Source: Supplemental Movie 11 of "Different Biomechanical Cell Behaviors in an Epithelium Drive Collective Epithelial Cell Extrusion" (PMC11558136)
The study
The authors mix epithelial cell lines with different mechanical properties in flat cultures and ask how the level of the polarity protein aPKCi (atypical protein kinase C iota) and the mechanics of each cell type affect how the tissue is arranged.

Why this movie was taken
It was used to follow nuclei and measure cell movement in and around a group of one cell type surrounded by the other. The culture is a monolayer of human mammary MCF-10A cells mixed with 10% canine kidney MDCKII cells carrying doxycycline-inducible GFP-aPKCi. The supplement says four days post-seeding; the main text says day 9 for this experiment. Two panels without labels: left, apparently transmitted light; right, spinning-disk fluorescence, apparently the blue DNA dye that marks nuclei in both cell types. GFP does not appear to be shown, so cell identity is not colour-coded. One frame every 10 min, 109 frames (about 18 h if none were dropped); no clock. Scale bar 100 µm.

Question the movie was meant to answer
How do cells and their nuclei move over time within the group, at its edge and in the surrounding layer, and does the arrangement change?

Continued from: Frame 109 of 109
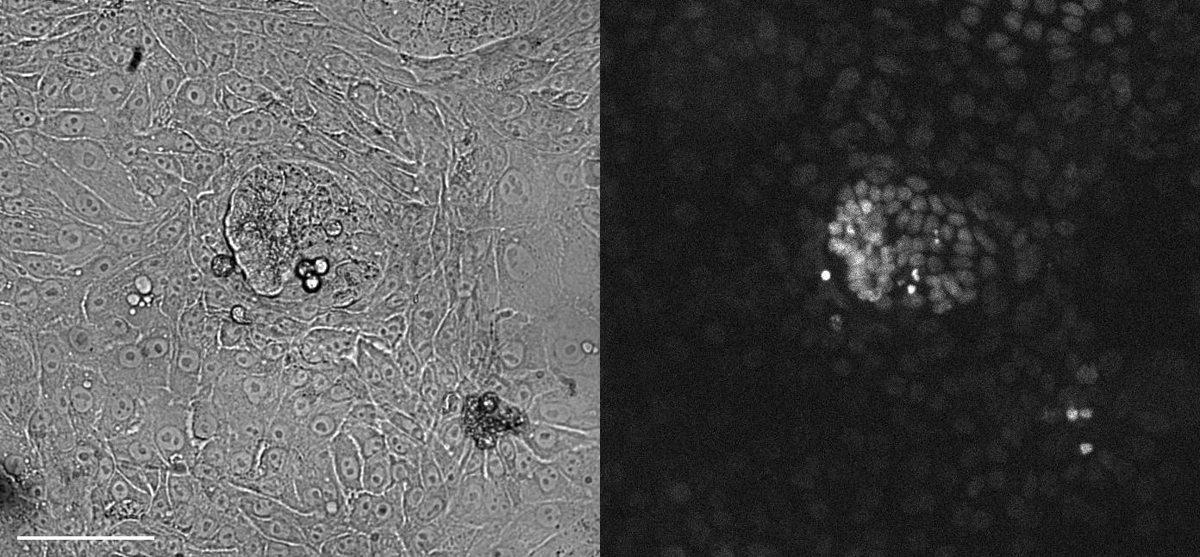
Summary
Two epithelia joined in one sheet keep a sharply sorted arrangement while tension, crowding and cell death reshape it. A compact island, probably MDCKII, lies among broader cells, probably MCF-10A; the paper's fixed cluster in Movie 10 likewise has GFP-aPKCi cells in a compact group. Inward drift begins within the first hour on the side away from the debris, and by 7 h the group has shrunk from roughly 160 to 110 µm across. While shrinking, the island turns as one body, about 15° clockwise between 2 and 4 h and most of the way back by 6 h. Its nuclei then slow markedly and it holds its size to 18 h, although its shape keeps changing.

Nuclei on one side become crowded and overlapping, with a DNA signal nearly twice that of the other side and lasting creases, so the layer there probably thickened, stacked or folded. The surrounding cells followed the retreating edge without a visible gap. Contraction within the island or along its rim, pushing from outside, or both could explain this. Probable apoptoses occurred at the rim near 6.5 h and between about 14 and 18 h, too few to explain the lost area.

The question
The movie answers this well for movement, less well for cause. The arrangement changes by compaction, mainly before frame 43, and no mixing is visible. In the first 7 h, nuclei shift a median of about 5–8 µm in an hour inside the island and at its edge, and about 5 µm outside. In the last 8 h this falls to about 2 µm in the island and just outside it, but only to about 4 µm farther out. Most neighbour contacts among tracked island nuclei, about 82–93%, survive each sampled hour, although the dense band is tracked poorly. The nuclear edge retreats most on the side away from the debris, by about 30 µm, and by about 15 µm on the opposite side. Cell identity is inferred, and there is no comparison of aPKCi levels.

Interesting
1. The island rotates, reverses and then stops as it crowds (frames 13–37). MDCK cells confined to discs 100–200 µm wide also rotate collectively, and cell division has been linked to reversals [PMC9943890]. I am confident of the turn and its reversal, but not of the driver. Filming many islands with a junction marker, with and without division blocked, would test this.

2. Compaction is lopsided. Nuclei overlap densely near the edge that retreated most but stay separate on the debris side. Uneven contractility, substrate grip or outside pressure could do this. I am confident of the asymmetry but not of its cause. The fixed cluster in Movie 10 has nuclei at several heights around an inner space, so a fold or cavity is plausible here. Three-dimensional imaging, traction measurements and laser cuts could separate these.

3. Probable deaths cluster at the island's edge, including two at the same notch (frames 88–109). In other epithelia crowding makes live cells extrude and then die [PMC12571905]; one dying cell could also affect its neighbour. Apoptosis is likely; the trigger is uncertain. A live caspase reporter, local density maps and caspase inhibition would test this.

4. A second dense group does not compact like the island: its nuclei remain well spaced (frames 25–109). Group size, aPKCi level or attachment could set different force balances. The group is partly out of view and its identity is unconfirmed. Imaging many whole groups with GFP-aPKCi, with and without doxycycline, would help.

